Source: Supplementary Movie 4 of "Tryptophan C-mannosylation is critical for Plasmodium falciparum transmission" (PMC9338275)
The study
The authors delete DPY19, a gene for an enzyme predicted to attach mannose to tryptophan in certain adhesion proteins, from the human malaria parasite Plasmodium falciparum (parent line NF54). They follow the parasite through its life cycle stages, including the formation of gametes from gametocytes, which live inside human red blood cells.

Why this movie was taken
It is one of a set of live lattice light-sheet movies of NF54 and ΔDPY19 gametocytes. This one is ΔDPY19 clone 2 and follows a male gametocyte (microgametocyte). Purified stage V gametocytes were moved from 37 °C into ookinete medium, which activates them, and imaged at once at 23 °C. After a title card there are two panels: left, cyan, membranes (Di-4-ANEPPDHQ); right, orange, tubulin (SPY650-tubulin). Both are 3D renderings in a gridded box. Volumes were acquired at one per second; playback speed is not stated. A clock is printed between the panels (h:min:s). No scale bar is visible in the frames supplied, and the grid spacing is not given.

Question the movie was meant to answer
In a parasite lacking DPY19, how do the shape, microtubules and surrounding membranes of a male gametocyte change over time after activation?

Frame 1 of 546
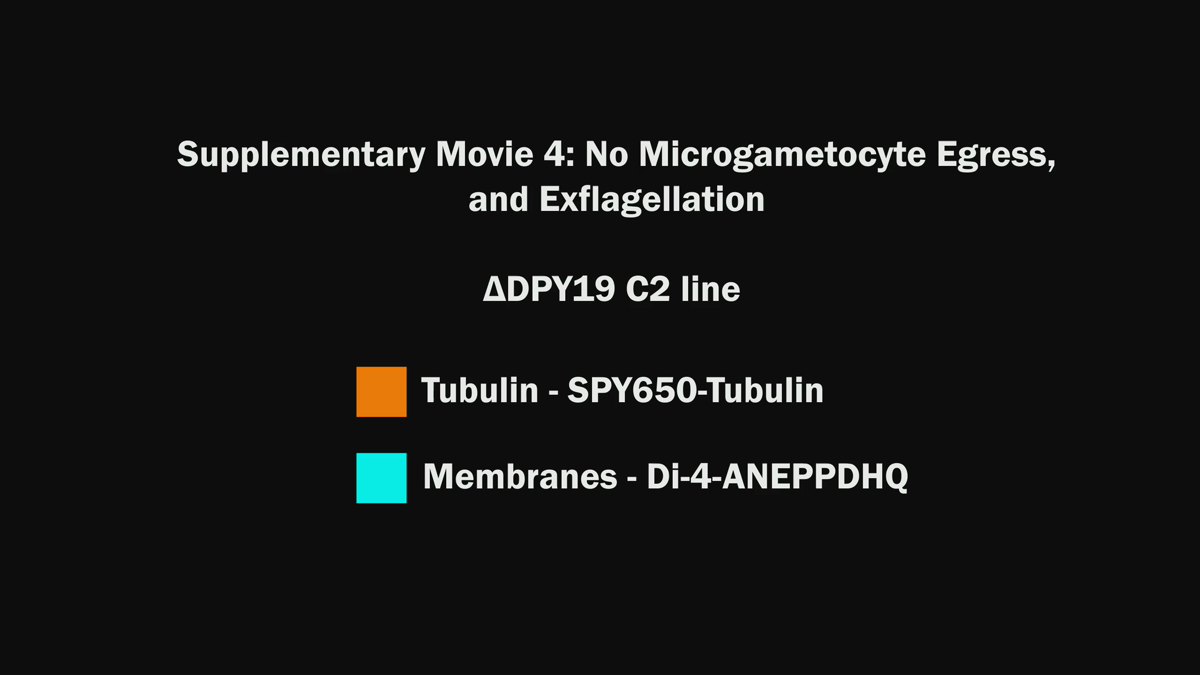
A mature male gametocyte of *P. falciparum* waits inside a red blood cell, wrapped in its own plasma membrane, the parasitophorous vacuole membrane and the host cell membrane. Its crescent shape was built on an inner membrane complex and a sheath of subpellicular microtubules, a sheath already being dismantled by stage V (PMC8789139). In normal parasites, a temperature drop plus xanthurenic acid or a pH rise triggers cGMP and calcium signalling. Within roughly 10 to 20 minutes the cell rounds up, replicates its DNA three times, assembles axonemes in its cytoplasm, breaks the vacuole membrane and then the host membrane, and releases up to eight motile microgametes (exflagellation).

This experiment asks which of those steps survive without DPY19, which is predicted to C-mannosylate tryptophans in thrombospondin-repeat proteins, probably as they fold in the secretory pathway. SPY650-tubulin should report sheath loss, spindles and axonemes, while Di-4-ANEPPDHQ should report the enclosing membranes, though it may not resolve the closely apposed layers.

No cell is shown yet. The title card, "No Microgametocyte Egress, and Exflagellation", is ambiguous, but the paper's movie list calls this "no microgametocyte egress with successful exflagellation". The claim is therefore that flagella emerge although the gametocyte itself never leaves its red cell. The coming frames must show how axonemes get out, and what happens to the membranes when they do.

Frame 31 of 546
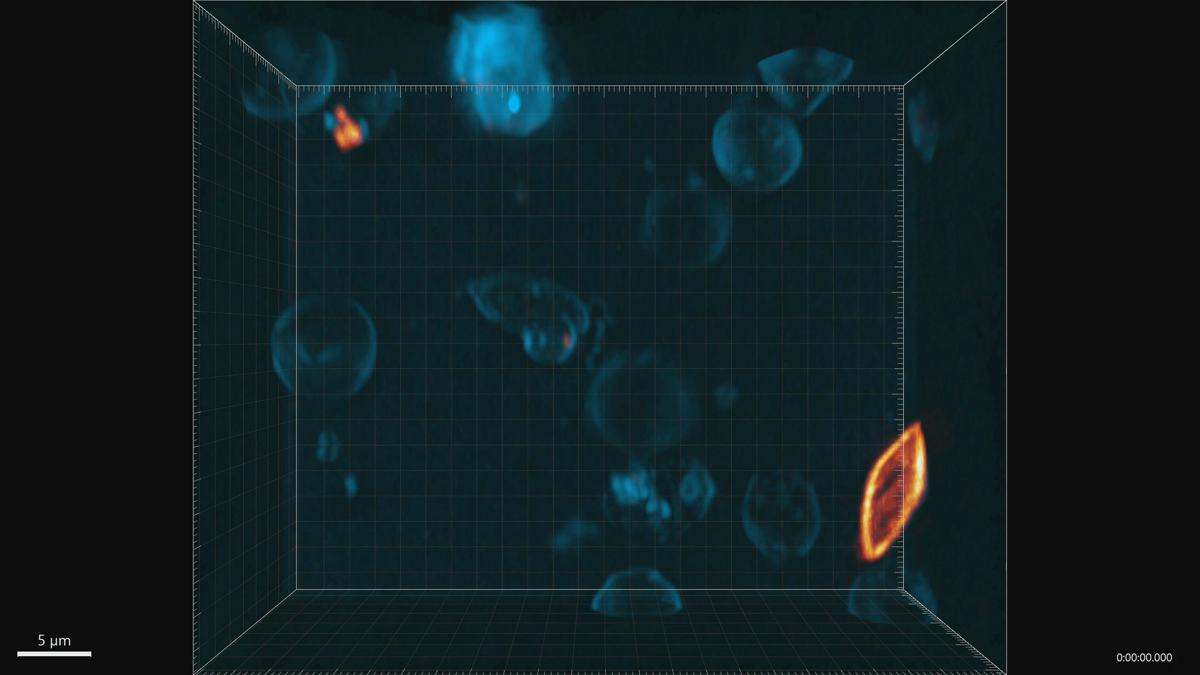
Two candidate ΔDPY19 gametocytes are in view at clock zero, the start of imaging just after transfer to activating medium, and they hold very different amounts of polymerised tubulin. One still has its resting architecture: a slender, pointed shell about 10 µm long by the 5 µm bar, bright around the rim and dimmer inside, as expected of a subpellicular sheath bracing the cell. Such sheaths can therefore be built and kept without DPY19. In an NF54 recording from this study, a cell marked as a female gametocyte has a similar shell, while a male at clock zero has almost no tubulin signal. The sheathed cell is thus more likely a female or a less mature gametocyte than the male to follow.

The better candidate male is a weakly labelled two-lobed cell, an elongated body with a small round lobe beside it and a single faint tubulin spot over that lobe. No axonemes stand out in either cell. Di-4-ANEPPDHQ outlines neighbouring round cells, about 6 to 7 µm across and largely without tubulin, probably uninfected red cells or ghosts. It barely shows around the sheathed cell in this merged view, so its vacuole and host membranes can't be judged. The small tubulin-bright body elsewhere may be another parasite or a fragment.

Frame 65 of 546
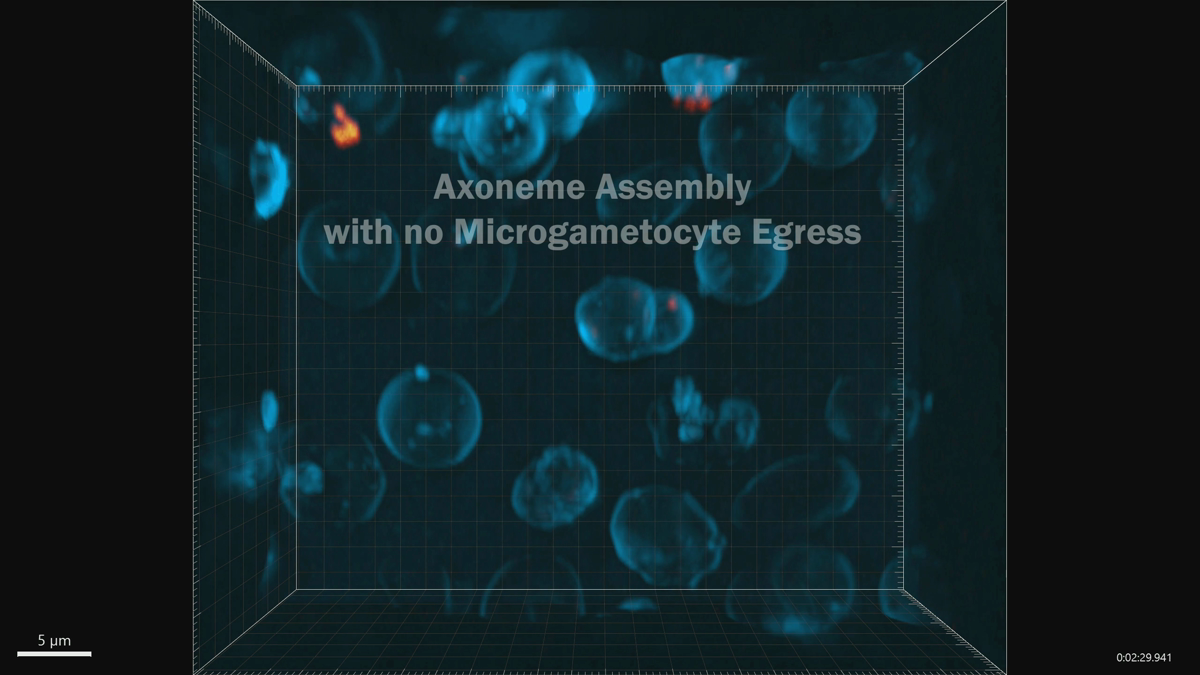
The weakly labelled two-lobed cell rounds up and builds what is probably its first mitotic spindle, so it is the likely male. Its larger lobe goes from elongated and tapered to nearly round over the first minute or so, though part of the change may be the cell settling into the volume. Inside that lobe, faint short tubulin pieces at about 0:36 join and lengthen into a straight rod of 4 to 5 µm by 1:36. The rod then fades by about 2:00 as the cell turns, leaving faint spots near the lobe's ends. In *P. falciparum* males the first spindle forms and lengthens across the parasite, with basal-body tetrads at its ends (PMC8853644), and it is visible 1 to 2 minutes after activation (PMC8789139). That fits the time, length and end spots. Growth from almost nothing argues against a sheath remnant; rotation may contribute to its loss, and no DNA marker confirms a spindle.

A separate tubulin spot stays over the smaller lobe throughout. Di-4-ANEPPDHQ still encloses both lobes without an obvious break, but which lobe is parasite and which is host remains unclear.

The sheathed gametocyte has neither lost its sheath nor rounded up; it drifts out of the imaged volume still angular. The caption announces axoneme assembly, but no coiled axonemes are visible yet.

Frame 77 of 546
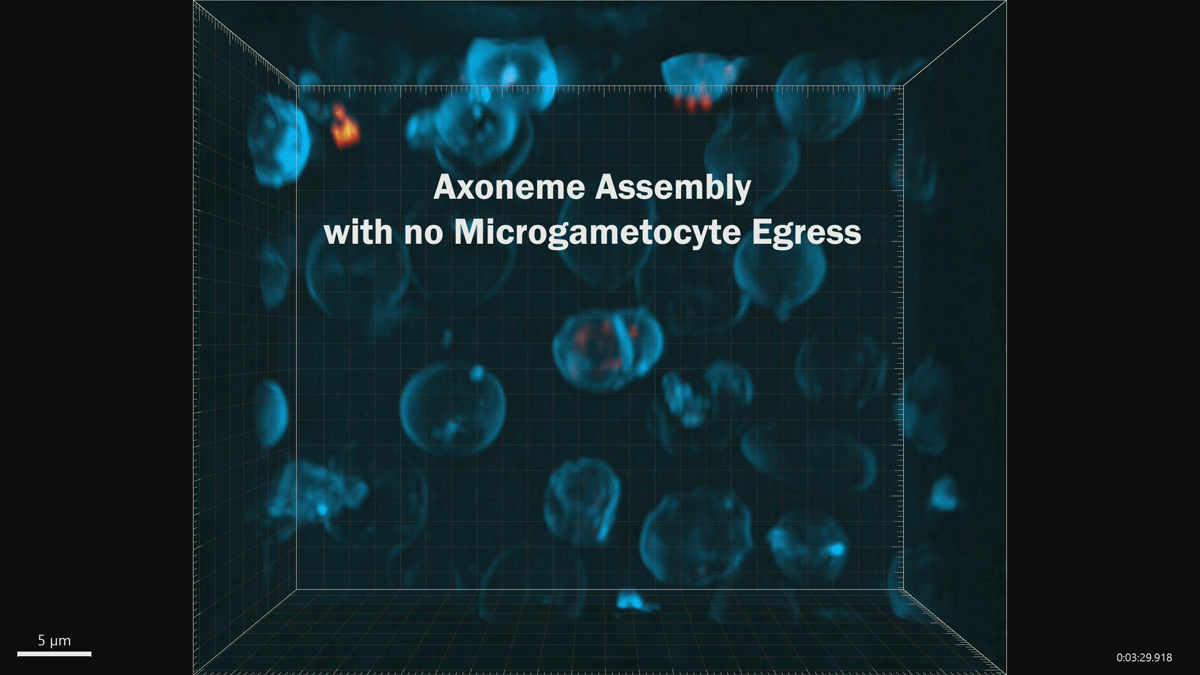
The candidate male is probably starting its axonemes inside a rounded body. Between about 2:30 and 3:30, the few faint tubulin spots in its larger lobe give way to several patches and short curved segments, gathered mainly into two clusters at opposite sides of the lobe beside its boundary with the smaller lobe. In *P. falciparum*, axonemes nucleate from tetrads of basal bodies at the two spindle poles (PMC8853644), so two opposed clusters with short segments fit nucleation after the first spindle. The signal rises over successive time points without matching gains in nearby cells. Rotation could also bring existing microtubules into view, and the dye may still be entering, so growth isn't proven.

The lobes come to overlap more as the cell turns, so the shorter outline needn't mean further rounding. Di-4-ANEPPDHQ still outlines both lobes and the boundary between them, with no visible opening. The spot over the smaller lobe persists, separate from the new segments, so which lobe holds the parasite is likely but not yet settled.

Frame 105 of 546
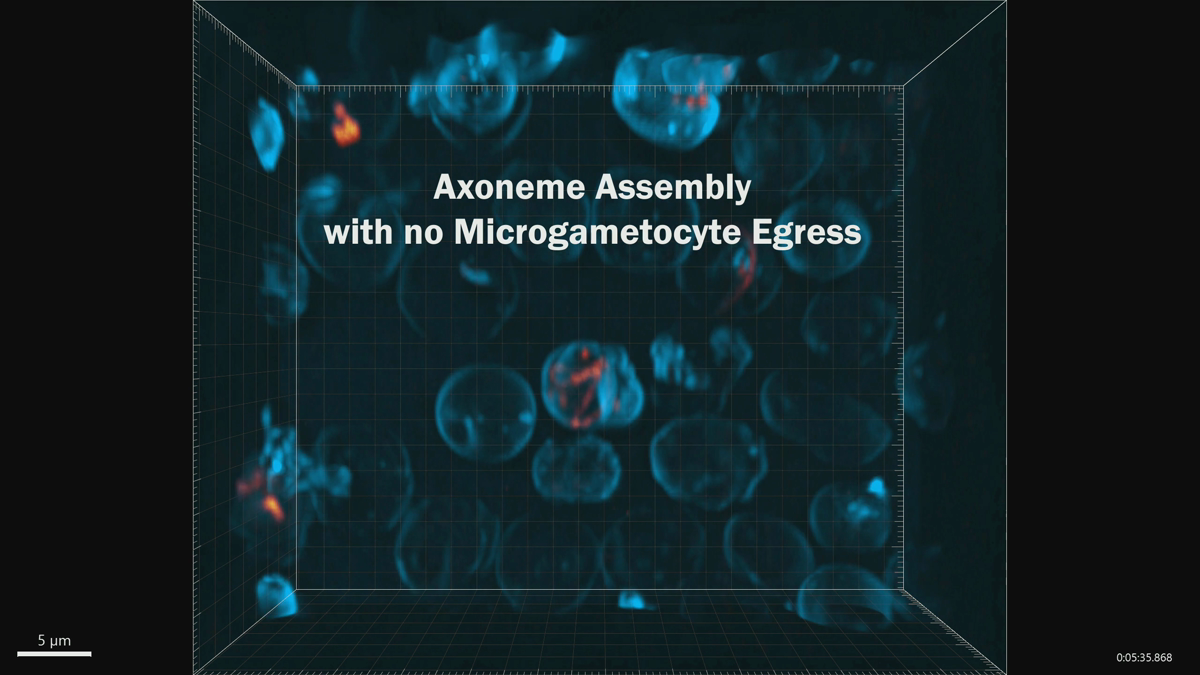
The ΔDPY19 gametocyte now looks convincingly male: it is assembling long microtubule bundles, most likely axonemes, inside its rounded body. From about 3:50 to 4:55, the scattered tubulin segments give way to curved strands along the larger lobe's rim, meeting at a bright focus beside the smaller lobe. By 5:10 to 5:35, several strands also cross the lobe. The focus could be a basal-body cluster or simply overlapping bundles. In *Plasmodium* males generally, axonemes elongate from basal bodies in the cytoplasm and coil around the nucleus, which would fit these arcs.

Rotation contributes to the changing pattern, but the added signal and length favour real growth. A bright tubulin body elsewhere stays similar, making general dye uptake a weaker explanation.

The strands lie mainly in the larger lobe, so it is probably the parasite and the smaller lobe residual host cell, helping settle my earlier uncertainty. Di-4-ANEPPDHQ still outlines both without a visible opening, and no strand projects outside. So assembly proceeds without DPY19 while the cell remains enclosed; at this early time, that isn't yet evidence of an egress block.

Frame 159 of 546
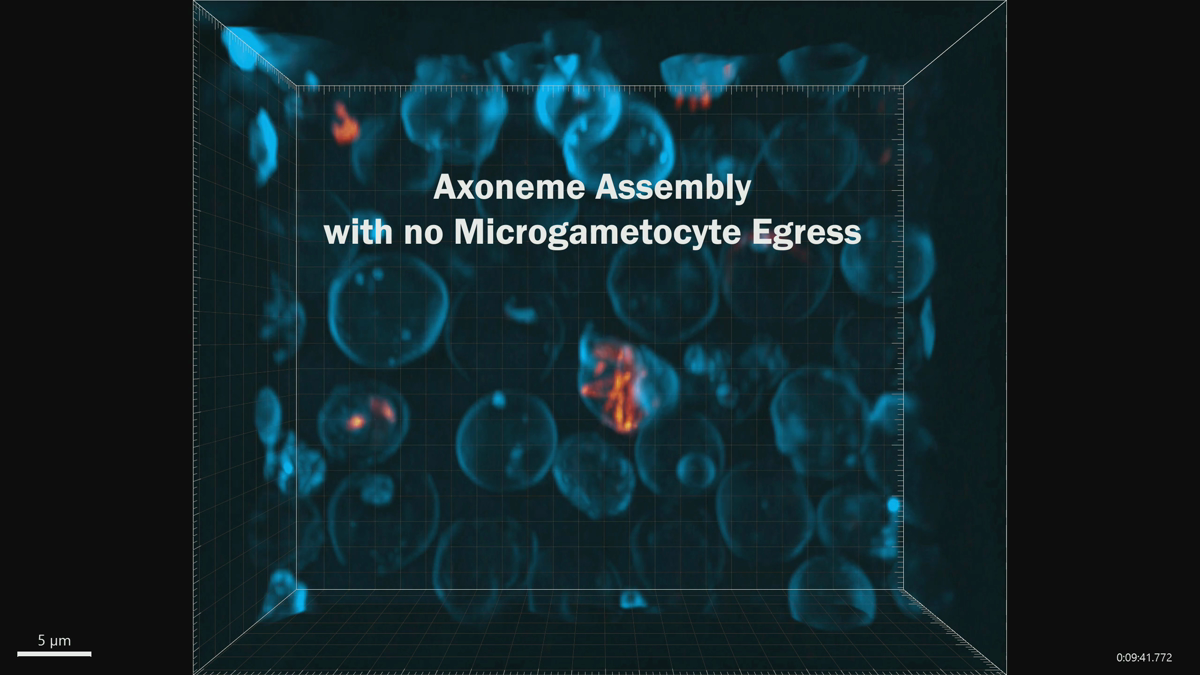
The ΔDPY19 male keeps building its axonemes, and they have become thick bundles packed inside a still-closed cell. By about 6:15 the thin strands of the larger lobe form arcs along its border. From 7:00 to 8:25 a bright, nearly straight bundle about 4 to 5 µm long runs beside the smaller lobe, with finer strands fanning from its ends, and by 9:40 several bright strands lie side by side. Rotation reshuffles the pattern, but the male's tubulin signal roughly quadruples between about 5:35 and 10:00 while a tubulin body elsewhere slowly dims, so continued polymerisation and bundling explain the gain better than dye uptake. The bright ends may be basal-body clusters or overlapping strands.

From 6:15 the larger lobe's membrane outline is often pointed at one end. Stiff axonemes may be pushing on it, or host membrane may be folding there. Di-4-ANEPPDHQ shows no clear opening, and no flagellum emerges.

A neighbouring round cell with two tubulin foci drifts in by 7:00. The foci could be spindle poles, but its identity is uncertain. At under 10 minutes, exflagellation isn't yet clearly overdue.

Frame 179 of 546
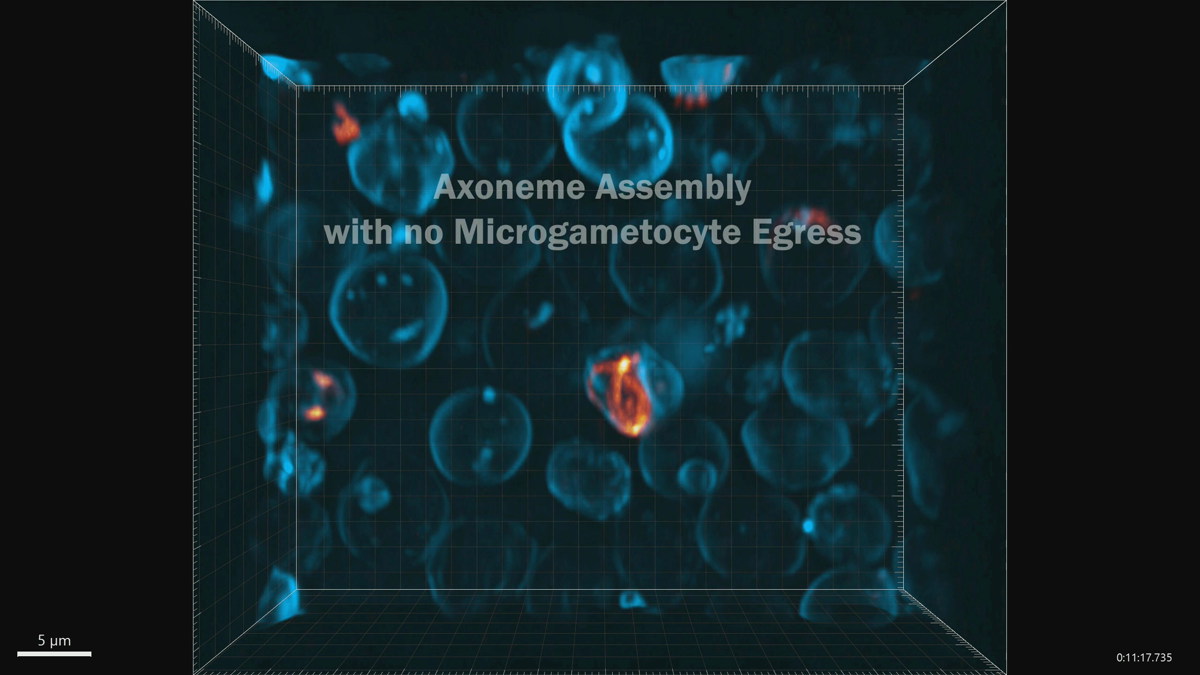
The ΔDPY19 male now has its axonemes coiled within its body. At 9:40 to 10:00 crossing strands still fan through the larger lobe. By about 10:17 they form an elongated closed loop around a tubulin-poor centre, and that loop persists to 11:17. In other *Plasmodium* males, axonemes grow to well over 10 µm, so inside a body about 5 µm across they must bend around the nucleus; the dark centre is probably that nucleus, though no DNA marker confirms it. The switch takes under 20 seconds, so the cell turning to show its coils face-on explains it better than sudden assembly. The bright ends are probably where bundles bend or overlap.

The pointed membrane tip disappears with the same turn, so it is weak evidence of axonemes pushing outward. Di-4-ANEPPDHQ still encloses the coils and the smaller lobe. A diffuse membrane haze beside that lobe at 11:17 could be a passing cell or debris; no flagellum emerges. The cell has entered the usual exflagellation window, but failure can't yet be called.

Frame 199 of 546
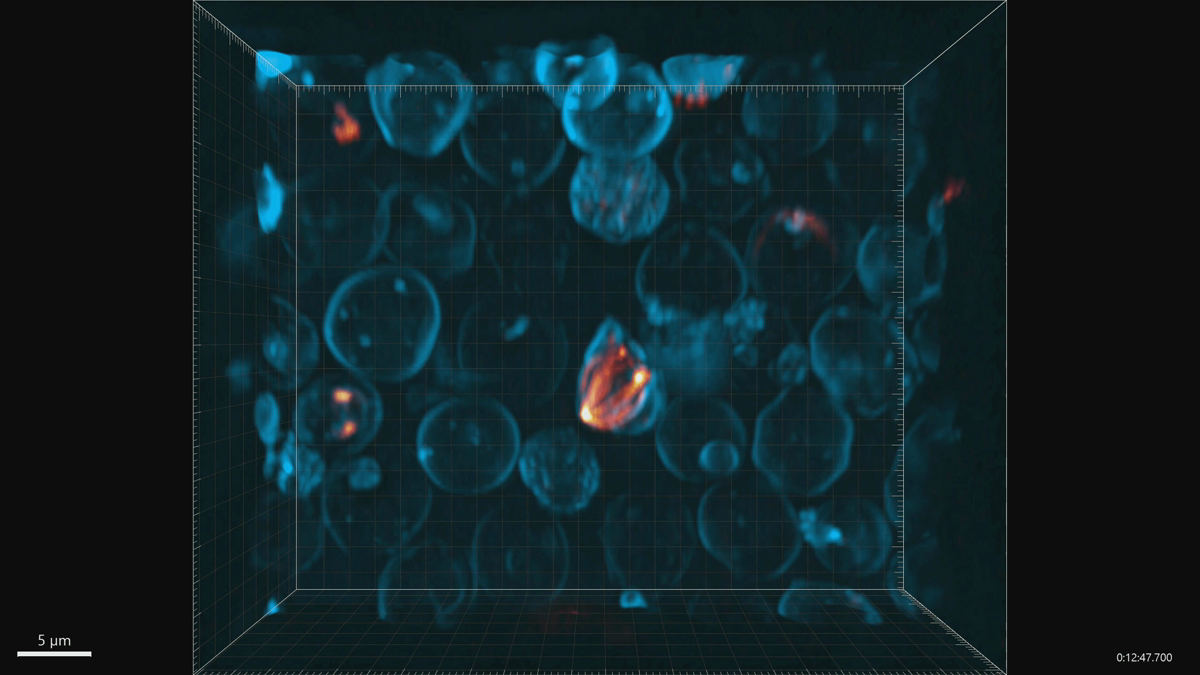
The ΔDPY19 male still holds its coiled axonemes inside an unbroken membrane outline. The tubulin loop stays until about 12:17, when it looks smoothest and most complete, about 4 to 5 µm long. By 12:35 it appears as an open hook, and by 12:47 as strands fanning between bright ends. The smaller lobe shifts across the parasite at the same time, so a turning cell explains this best. The axonemes could also be bending, but these samples are too far apart to show beating.

The pointed membrane tip returns with the fanned view, which suggests a lasting feature of one side of the cell. Membrane extends beyond the visible strands there, favouring a fold of host or vacuole membrane over axonemes pressing outward.

The haze beside the smaller lobe persists, making a briefly passing cell less likely; debris or a lysed ghost is possible. No flagellum emerges. The block, if this is one, would therefore fall after axoneme assembly, but nearly 13 minutes at 23 °C is still too early to call failure.

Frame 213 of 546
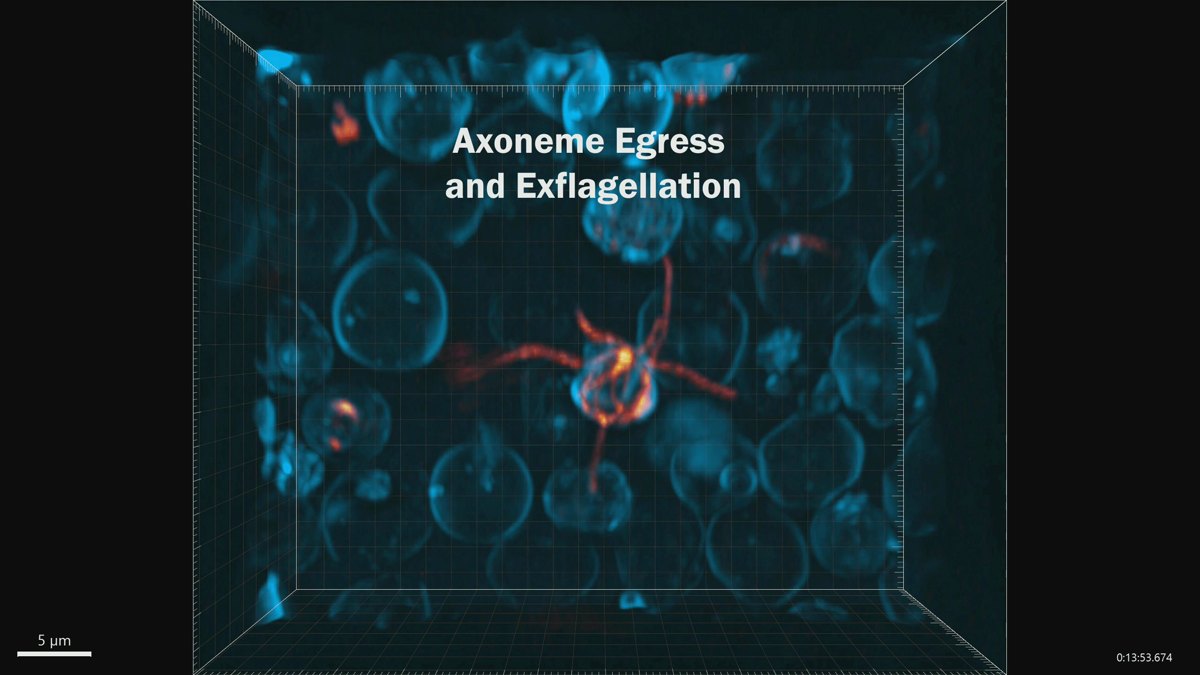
The male gametocyte is exflagellating: its axonemes push out through the enclosing membranes and extend as flagella while its body stays wrapped. At 13:17 they are still coiled inside. At 13:23 one flagellum projects from the side away from the pointed membrane tip, and by 13:29 several more fan from a bright focus near that tip. By 13:53 five radiate, the longest reaching roughly 8 µm, while the loop inside becomes thinner and dimmer. Such rapid extension fits uncoiling of prebuilt axonemes by dynein-driven beating, rather than new polymerisation; the blurred far end of one suggests movement faster than a volume scan. The two exit sides could be the two basal-body poles, but that is a guess.

The membranes don't visibly open or collapse. The tip shrinks to a blunt knob and the lobes overlap as the cell turns, but the Di-4-ANEPPDHQ outline stays about 6 µm across, with no sudden loss of area as flagella appear, and a bright band like the old boundary with the smaller lobe still crosses it. The axonemes therefore seem to pierce an envelope that the gametocyte hasn't left, though single layers aren't resolved. In NF54 recordings from this study, one male left its red cell within a minute and another partly by about 7 minutes, before their flagella emerged.

No microgamete has visibly detached. In this male, exflagellation proceeds without DPY19 and without visible egress of the cell body.

